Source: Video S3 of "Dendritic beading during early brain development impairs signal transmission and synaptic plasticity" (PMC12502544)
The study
The authors use two-photon imaging and field recordings in brain slices and awake mouse pups to study dendritic beading, a varicose swelling of dendrites after excessive glutamate receptor activation, and how it relates to neuronal function in early development.

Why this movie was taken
It examines calcium responses in dendrites after excitotoxic injury. Acute neocortical slices from Thy1-GCaMP6s pups (about P11–13) express the calcium sensor GCaMP6s sparsely in neurons (brighter when calcium rises). Beading is induced with NMDA (30 µM, 10 min); responses are recorded about 40 min or more later. A single electrical pulse is given through an electrode in deep layers IV/V, after a baseline of roughly 8–10 s. Left, "Raw": fluorescence in pseudocolour, dark blue low to yellow-white high. Right, "Delta F/F0": the same field in grey, showing change relative to baseline (brighter means an increase). Asterisks mark beads. Single plane, median filtered, acquired at about 29 Hz, playback 12×. No clock or stimulus mark is evident in the frames supplied. Scale bar 10 µm.

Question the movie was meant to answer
How does calcium change along the dendrite, in the beads and elsewhere, when the tissue is stimulated?

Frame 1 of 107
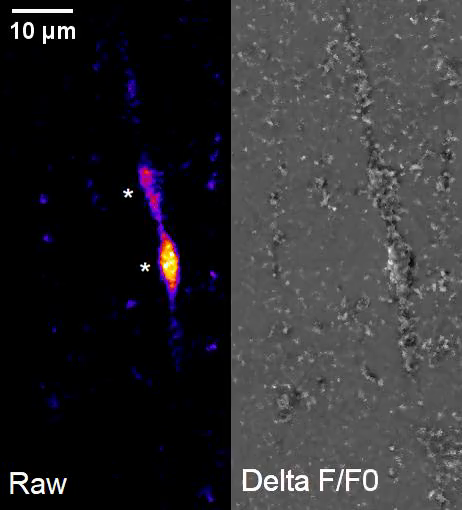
This is a stretch of dendrite from a cortical neuron, probably a pyramidal cell, that NMDA has reshaped into swellings joined by thin necks. Normally a dendrite is a fairly even cable: synaptic glutamate opens AMPA and NMDA receptors, depolarization and back-propagating spikes open voltage-gated calcium channels, and pumps, exchangers and buffers then bring calcium down again. In excitotoxic beading, known from other work, ion entry draws in water while the cytoskeleton gives way, so the shaft balloons in places and pinches between them. The electrical pulse will test whether such a dendrite still receives or conducts excitation, and whether calcium rises in the beads, the necks or both.

For now the dendrite appears to be at rest, but still beaded well after the NMDA exposure. The lower bead, a spindle roughly 10 µm long and 3 µm wide, gives much the strongest GCaMP6s signal; the upper one is dimmer and the necks are faint. That need not mean higher calcium in the bead, since a swelling also holds more sensor in the focal plane. Delta F/F0 supports a baseline state, with only mixed speckle along the dendrite; the paired light and dark edges of the lower bead suggest slight movement rather than calcium entry.

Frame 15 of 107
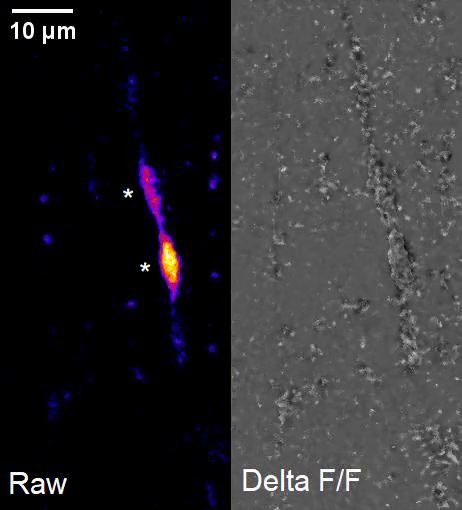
The dendrite stays at rest: neither bead nor the shaft beyond them shows a calcium rise that outlasts the flicker between frames. The lower bead keeps the strongest GCaMP6s signal and the upper one stays dimmer, while Delta F/F0 remains mixed light and dark along the whole process. Light and dark rims come and go around the lower bead without its interior brightening, which again fits slight movement.

This steadiness suggests that calcium entry and removal are balanced, with no spontaneous transient and no progressive calcium overload over this stretch. It does not show that resting calcium is normal, because Delta F/F0 hides a constant elevation. The beads also hold their shape, and a thin labelled neck still joins them, so the dendrite looks pinched rather than severed, though whether that neck can carry a signal is untested. The pulse has probably not yet come.

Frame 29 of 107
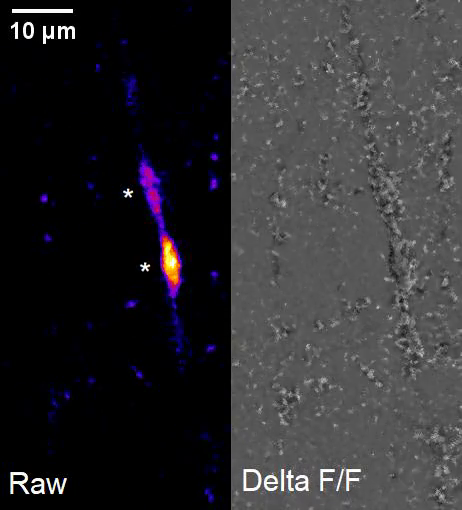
The dendrite remains at rest, with no calcium rise that spreads along it or persists in either bead. GCaMP6s in the lower bead stays strongest, and its small bright core at the end is no larger than the flicker seen earlier. In Delta F/F0 the bead now has a dark rim on one flank and a lighter one on the other, with the shaft above partly sharing this pattern. Calcium entering a bead should brighten its whole width, so a slight sideways shift of the tissue is the likelier cause.

The beads also neither swell further nor recover, so the injury looks stable over this short stretch, probably because water and ion balance change more slowly than this. Nothing here yet distinguishes a quiet but excitable dendrite from one that can no longer respond. If the pulse has not yet come, as seems likely, this remains the baseline for judging a response.

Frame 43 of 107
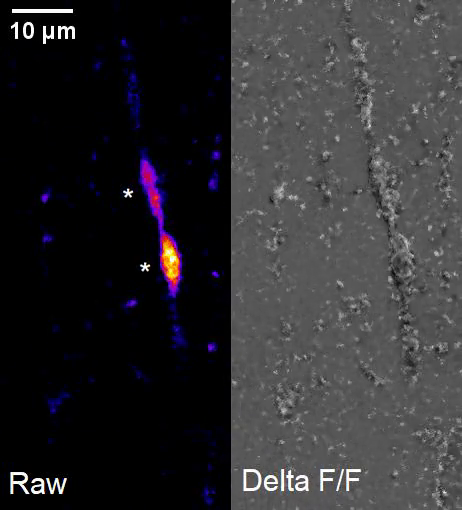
The dendrite is still essentially at rest: no calcium rise starts at one point and spreads, and neither bead brightens and stays bright. GCaMP6s in the lower bead dips and returns by about as much as it did earlier. The thin shaft beyond the upper bead looks a little lighter in Delta F/F0 at the end, with its faint raw signal visible over a longer stretch, but similar patches came and went there just before, so it can't yet be called a response. If it strengthens and persists, it would mean that calcium is entering the less swollen shaft.

The lower bead now has a lighter rim around an unchanged or slightly darker core. Calcium entering through the membrane could begin at the rim, but in a process this narrow it should diffuse inward within a fraction of a second, so a small shift in focus or position is likelier. The neck between the beads remains continuous, so a route for current may survive, though it is still untested.

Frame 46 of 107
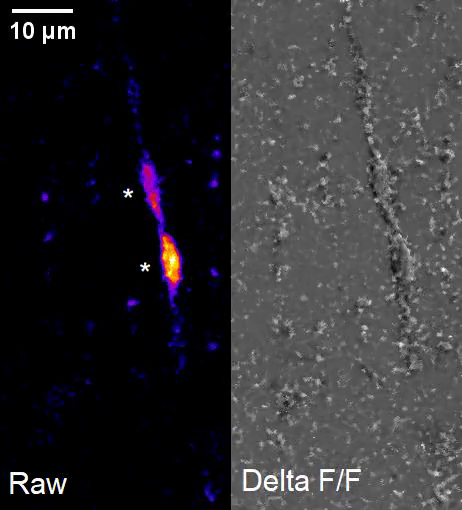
The dendrite is still at rest, and the possible calcium rise in the thin shaft beyond the upper bead has not held up. That stretch falls back to mixed light and dark in Delta F/F0, and its raw GCaMP6s signal is again faint and broken. Evoked calcium entry should have grown or lingered, because this sensor releases calcium slowly, so the earlier lightening was most likely noise or a small change in focus.

The lower bead once more has a dark flank opposite a light one while its raw brightness stays within its usual range. This fits a slight sideways shift better than calcium gain on one side, since calcium should even out across so narrow a process. Both beads and the neck joining them keep their form. The dendrite therefore shows no sign yet of having been excited, and if the pulse is still to come, its ability to respond remains untested.

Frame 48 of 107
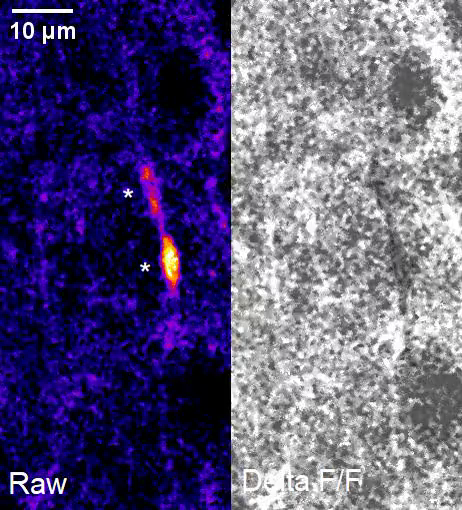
The surrounding neuropil has abruptly become active, from frame 47, while the beaded stretch gains far less, so the electrical pulse has probably just arrived. GCaMP6s brightens across the fine processes within a single frame and strengthens further in the next. Rounded areas about 10 µm wide stay dark, probably cell bodies lacking the sensor, so this isn't stray light. The near-simultaneous rise suggests that the pulse fired many axons, opening presynaptic calcium channels and releasing glutamate onto other neurites.

The lower bead stays within its resting flicker and stands out in Delta F/F0 as a dark silhouette. The upper bead and neck do gain raw signal, by about a fifth and two-fifths, beyond earlier flicker, but the upper bead's Delta F/F0 gain is less than half that of the tissue around it. Overlapping active processes could add this much light, though some calcium entry isn't excluded. The thin shafts brighten about as much as the surrounding haze. The lower bead may be electrically isolated or stripped of working synapses; alternatively its sensor may be near saturation, and its high baseline shrinks the ratio. A patch just beyond it brightens strongly, but lies about 1.5 µm to one side of the resting shaft, so it is probably a neighbouring process or a side branch.

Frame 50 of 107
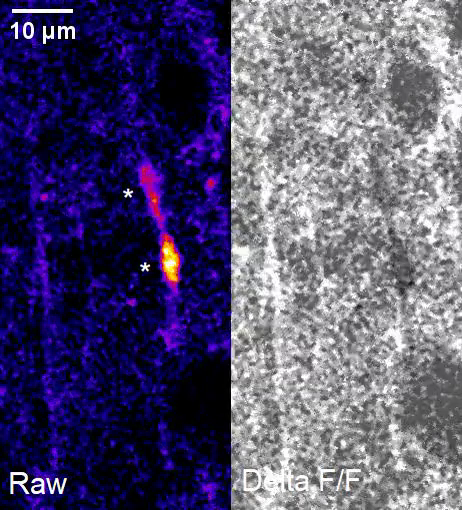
Calcium now stays raised in distinct long processes while the diffuse neuropil response begins to fade. An evenly thin, unbeaded neurite beside the beaded dendrite, probably another dendrite, stands out along much of its length in both raw GCaMP6s and Delta F/F0, having peaked a frame later than the neuropil. The weaker haze probably comes from many fine axons and spines. The neurite may hold its signal because larger or repeated calcium entry takes longer to clear, although a wider process also rises above noise more easily.

The patch beyond the lower bead now looks like part of a thin line running on past the dark cell body. That line parts from the dendrite's resting shaft, lying about 3 µm away by the edge of the cell body, so it is probably another neurite or a side branch rather than the main shaft continuing.

The lower bead remains dark in Delta F/F0 without falling below its resting level, so the silhouette reflects missing gain. The upper bead and neck keep their modest gain, still well below that of the tissue around them, so overlapping light and weak calcium entry both remain possible. Sensor near-saturation in the lower bead is also possible.

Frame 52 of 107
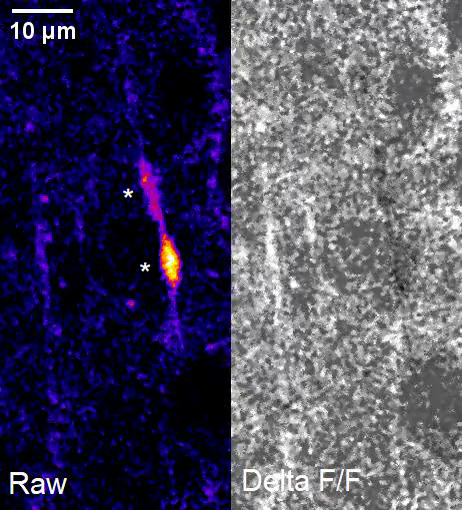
Calcium is being cleared from the neuropil, while the lower bead still shows no delayed rise. The diffuse Delta F/F0 haze is down to about three-fifths of its peak. If the pulse followed the 8–10 s baseline, only about a second has passed, so the decline probably combines calcium extrusion and buffering with GCaMP6s's slow release of calcium. The unbeaded neurite keeps about three-quarters of its peak, strongest along its middle stretch but patchier toward its ends, where its smaller gain may be sinking into noise.

The patch beyond the lower bead also keeps about three-quarters of its peak, so the process there handles calcium much like the unbeaded neurite. The dendrite's thin shaft passes beside it, as it did at rest, but this closeness doesn't show that the two belong to one cell.

The upper bead is still darker than its surroundings in Delta F/F0, yet its raw signal has only slipped back toward rest and remains slightly above it. This is the modest gain fading along with the neuropil, as either overlapping light or weak calcium entry would do, and not a calcium fall.

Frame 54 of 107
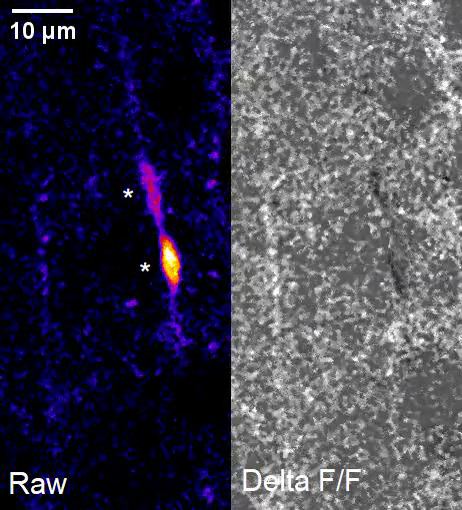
Calcium is returning toward baseline in the neurites that responded, and the lower bead still shows no late rise. The unbeaded neurite has lost nearly half of its peak gain: its raw GCaMP6s signal is becoming a broken string of spots, though Delta F/F0 still shows it as a light line, while the neuropil haze thins a little further. Decay without a second rise fits one brief bout of calcium entry followed by extrusion. The sensor's own release of calcium, with a half-time of about 0.8 s at 20 °C (PMC5138832), probably sets much of the pace.

The patch beyond the lower bead is fading in step with the unbeaded neurite, so the process there seems to clear calcium normally, whether it is a side branch of this dendrite or another neurite.

The darkening of both beads now lies mainly along the same flank, with most of the lower bead's interior a neutral grey and still bright in raw. That fits a small sideways shift. The upper bead and neck have lost most of their modest gain. Failed calcium entry and a near-saturated sensor both remain possible for the lower bead.

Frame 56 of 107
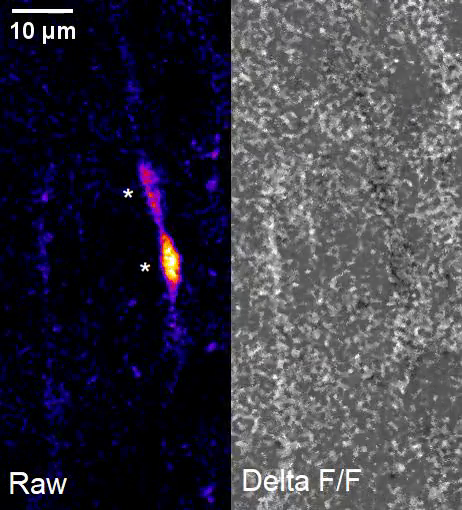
The responding tissue is well into its decay, and the lower bead has passed through the rise and most of the fall without a visible response. The neuropil haze has thinned to scattered Delta F/F0 speckle, under a third of its peak, while the unbeaded neurite keeps a little under half, mainly along its middle stretch. If the earlier timing estimate holds, about two seconds have passed since onset, a plausible decay for GCaMP6s after brief calcium entry. It also suggests that extrusion still works in these neurites despite the NMDA exposure.

The patch beyond the lower bead has fallen to about a third of its peak, though it remains lighter than the tissue around it.

Both beads lose their dark flank and return to mixed speckle. The upper bead's raw signal is close to rest, so its earlier gain has faded with the neuropil. That shared time course would follow from overlapping light, but weak entry into the bead could look the same. For the lower bead nothing here separates failed calcium entry from a near-saturated sensor.

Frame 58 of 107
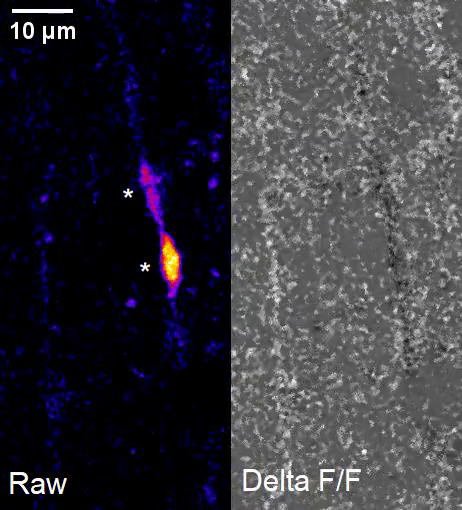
Calcium clearance is far advanced in the responding tissue, and neither bead shows a late rise. The neuropil's Delta F/F0 haze is sparse, below a fifth of its peak. The unbeaded neurite still holds about a third of its peak gain as a thin, patchy line, with raw GCaMP6s close to background. This slow tail probably reflects the last calcium leaving both the cytoplasm and the slow sensor rather than fresh entry.

The patch beyond the lower bead keeps about a quarter of its peak gain, mixed with dark specks along the neighbouring shaft, so calcium there is also still being cleared.

The dark flank I described as lost has returned, as a narrow line along the lower bead and through part of the upper one. The lower bead's raw signal remains strong and its far side neutral, so slight movement explains this better than a calcium fall. The upper bead and neck are back within their resting range. The beads and their neck keep their form, with no recovery visible after the surrounding activity.

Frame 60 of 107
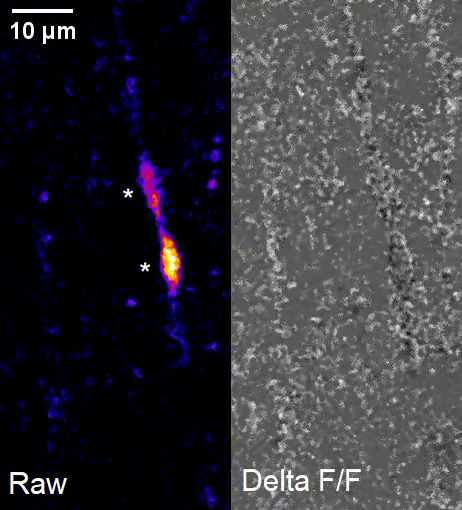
The responding neurites have almost finished clearing their calcium, and the lower bead still shows no late rise. The unbeaded neurite keeps a short, patchy gain along its middle stretch in Delta F/F0, a little over a fifth of its peak, while the neuropil has thinned further to scattered speckle. With the timing assumed earlier, this is about two and a half seconds after onset, so the remaining signal is probably GCaMP6s releasing its last calcium.

The upper bead loses its dark line and in this one frame is about a fifth brighter in raw than at rest, having been at rest in the frame before. The surrounding tissue doesn't rise with it, and the lower bead brightens only slightly, so a focus change or noise is likelier than a delayed calcium response. The lower bead has a mottled interior with darker edges but stays bright in raw, which again fits slight movement.

The shaft beyond the upper bead is still a little lighter in places, a remnant of the gain it shared with the haze rather than a delayed calcium wave. A thin process still runs on from the lower bead, showing that the dendrite is physically continuous there, though not that it conducts.

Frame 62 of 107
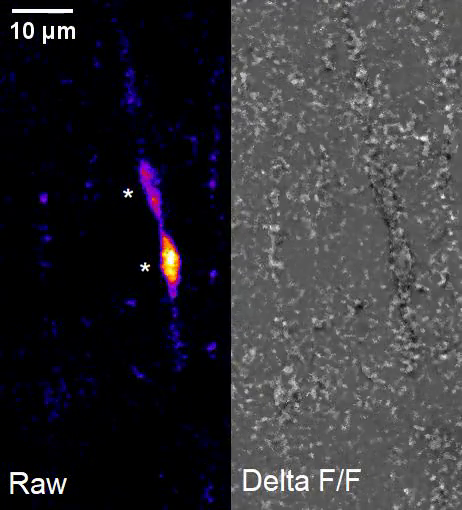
Calcium in the responding tissue is close to its pre-stimulus level, and the beads still show no late rise. The neuropil's Delta F/F0 speckle is sparser than two frames ago, and the unbeaded neurite keeps only a short fragment of gain, with raw GCaMP6s reduced to isolated spots. By the earlier timing estimate this is about three seconds after onset, so calcium extrusion and sensor unbinding have nearly run their course.

The upper bead is back at its resting raw brightness, so its brightening in my last note lasted a single frame, too brief for calcium seen through this slow sensor. A dark line runs along one of its flanks and continues past the neck. The lower bead keeps its bright core, and the dark line stays on one side, so slight movement or a focus shift remains likelier than a calcium fall. The shaft beyond the upper bead darkens and then lightens in patches within two frames, too briefly for a calcium wave.

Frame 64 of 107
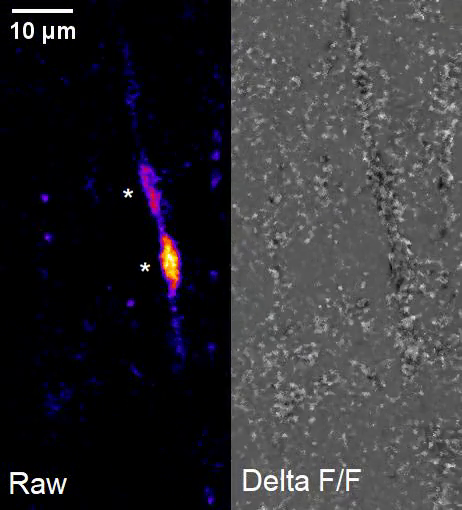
The responding neurites have now all but returned to their resting calcium level, and the beaded dendrite still shows no late rise. The last fragment of gain in the unbeaded neurite breaks into scattered Delta F/F0 spots, leaving only a few points of raw GCaMP6s, and the neuropil is sparser still. No second rise follows at roughly three to three and a half seconds after onset, so the pulse seems to have caused one bout of calcium entry rather than continuing network activity or a spreading depolarization.

The upper bead contains dark flecks mixed with light ones, and the lower bead is lighter along one flank and darker along the other, while both keep their raw brightness within the usual range. This again fits slight movement better than calcium change. The patch beyond the lower bead lightens a little, but no more than its earlier flicker, so it is not a renewed response.

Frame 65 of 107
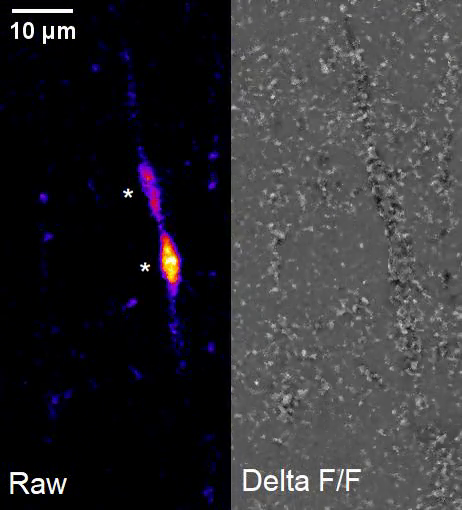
The tissue is essentially back at its resting calcium level, and the beaded dendrite still shows no late rise. The unbeaded neurite again has a short, thin line of Delta F/F0 gain along its middle stretch, where my last note saw only scattered spots, so a trace of its response, a few percent of the peak, probably lingers although its raw GCaMP6s is down to a few points.

Both beads hold mixed light and dark specks and stay within their usual raw range, and the process beyond the lower bead is faint and broken without clear net gain. The two beads did not behave identically: the dimmer upper one gained a little signal with the neuropil and lost it again, whereas the bright lower one gained nothing that rose and decayed. That difference could reflect more overlapping neuropil light on the dimmer, slighter bead, weak calcium entry there, or a sensor nearer saturation in the lower one. It therefore doesn't decide between failed entry and saturation. The swellings and their neck are unchanged.

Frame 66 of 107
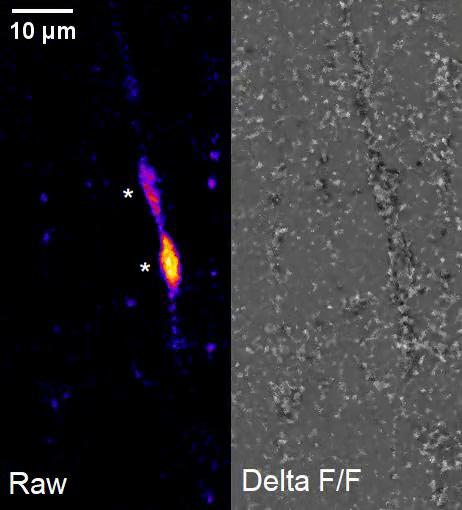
The tissue is within a few percent of its resting calcium level, and the beaded dendrite shows no late rise. The line of gain in the unbeaded neurite again breaks into scattered Delta F/F0 spots, but averaged along its length the neurite is still slightly above rest, at roughly a twentieth of its peak. This fits the slow end of clearance, with the single-frame pattern of spots set by noise.

In the upper bead, the part nearer the neck becomes a little lighter while the far end darkens, and raw GCaMP6s loses its small peak at that far end. Calcium moving within the bead could do this, but the shift is no larger than earlier flicker, so noise or a slight focus change is likelier. The lower bead keeps its bright core and a mottled, near-neutral Delta F/F0 interior. The neck still joins the two swellings, and neither has begun to recover its shape. Failed calcium entry therefore remains the likelier reading for the lower bead, with a near-saturated sensor not excluded.

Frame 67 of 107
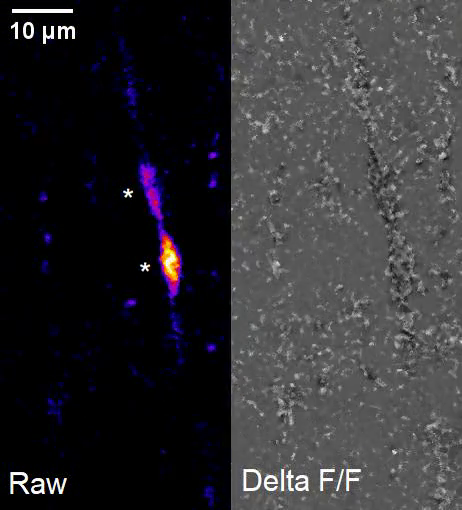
The tissue stays at its resting calcium level, about four seconds after onset by the earlier estimate, and the beaded dendrite still shows no late rise. In the upper bead, the lightening near the neck has already given way to mixed dark and light Delta F/F0, with a dark line along the flank away from the neck. Its raw GCaMP6s is slightly dimmer but within its usual range, so the uneven pattern in my last note was flicker or a focus change, not calcium moving within the bead.

The thin shaft beyond the upper bead is traceable over a longer stretch in raw and a little lighter in places, as it was before the pulse, so this is not a delayed response. The lower bead keeps its bright core and mottled interior. Both swellings and their neck are unchanged, which adds nothing new to the choice between failed calcium entry and a near-saturated sensor.

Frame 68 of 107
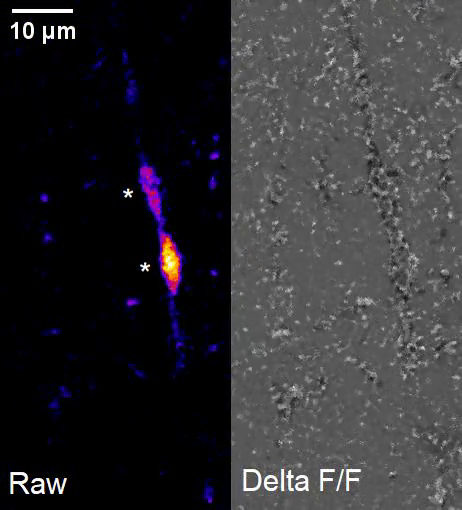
The tissue stays at its resting calcium level, and neither bead shows a late rise. The thin shaft beyond the upper bead, longer and lighter in my last note, is again reduced to short fragments of raw GCaMP6s with mixed Delta F/F0, which confirms that its lightening was flicker. The process running on from the lower bead is now more continuous in raw, but its Delta F/F0 is mixed, with no net gain along it, so calcium has probably not entered there again.

The upper bead has a coarser mosaic of dark and light patches while its raw brightness hardly changes. A real calcium fall should darken the bead more evenly, since calcium diffuses across so narrow a process quickly, so noise or slight movement is likelier. The swellings and their neck keep their form, and failed calcium entry versus a near-saturated sensor stays unresolved.

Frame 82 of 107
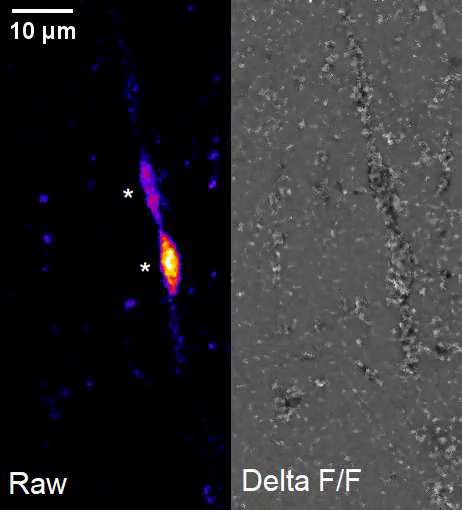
The tissue stays at its resting calcium level through about seven seconds after onset by the earlier estimate, with no second round of activity in the neuropil or the unbeaded neurite. One bout of calcium entry followed by full clearance therefore still fits, and pumps and exchangers in the responding neurites seem able to hold calcium down.

From about frame 73 the lower bead turns slightly lighter across much of its width in Delta F/F0 and stays so on average to the end of the interval, although the pattern is uneven and one flank is darker. This could pass for a small, late calcium gain. But it begins as the bead drifts about 0.1 µm sideways, back toward where it lay at the start of the movie, when it looked equally light. It is not shared by the upper bead, and raw GCaMP6s stays within its usual range, so movement is the likelier cause. The beads and neck keep their form, so neither structure nor responsiveness has visibly recovered.

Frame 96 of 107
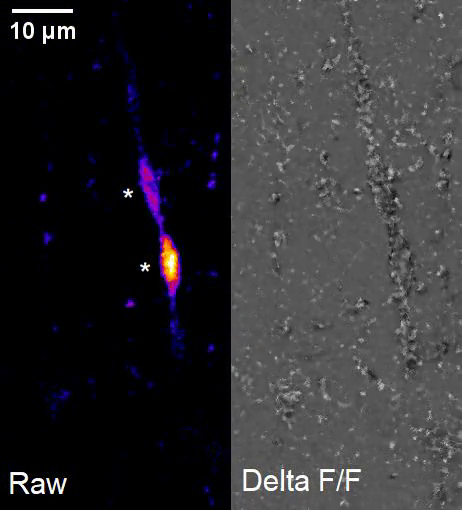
The tissue stays at its resting calcium level to about ten seconds after onset by the earlier estimate, and the beaded dendrite still shows no delayed response. The slight lightening of the lower bead lasts until about frame 92 and then goes as the bead slides back sideways. It neither grew nor spread into the neck, so it was almost certainly movement and not calcium entry. Fine neurites beside the upper bead lighten in small clusters now and then, but these break up quickly and never recruit the surrounding neuropil, so they are probably noise or isolated activity, not a second network response.

The upper bead and neck now carry more dark flecks, and their raw GCaMP6s averages several percent lower than just before the pulse, though single frames mostly stay within flicker. A slight focus change could do this, so a calcium fall isn't established. The thin shaft beyond is again traceable down to the bead, supporting physical continuity but not conduction. The swellings keep their form. After a similar NMDA exposure in cultured cortical neurons, beads are reported to take about two hours to disappear (PMC4889853), far longer than clearing one bout of calcium; failed entry and a near-saturated sensor remain unseparated.

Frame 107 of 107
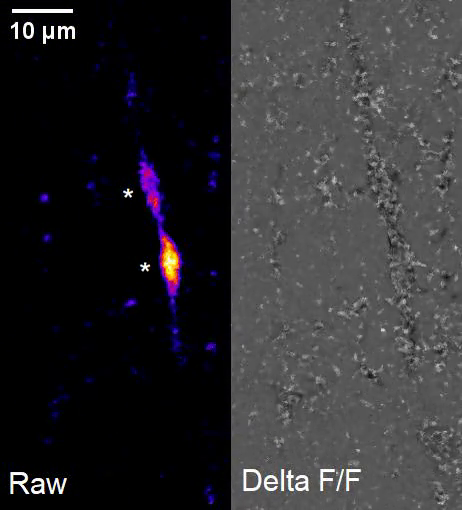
The tissue stays at its resting calcium level to the end, about twelve seconds after onset by the earlier estimate, and the beaded dendrite never shows a delayed response. The dark flecks in the upper bead and neck give way to mixed Delta F/F0 speckle, but both end roughly a tenth dimmer in raw than just before the pulse. As the lower bead does not dim, a slight focus change is likelier than bleaching, though a small calcium fall isn't excluded. The lower bead keeps its bright core, and the thin shafts on either side remain faint, with no lasting gain.

Across the movie, one bout of calcium entry in the neuropil and an unbeaded neurite cleared within seconds, while the lower bead showed no transient and the upper bead and neck only a modest one that overlapping neuropil may explain. Both beads stayed swollen. The tissue could therefore still be excited after NMDA, but this beaded stretch responded weakly or not at all. Failed entry, through lost synaptic drive, poor conduction or inactivated channels, is my likelier reading. A near-saturated sensor remains possible, and a single dendrite without its own pre-injury response can't settle it.

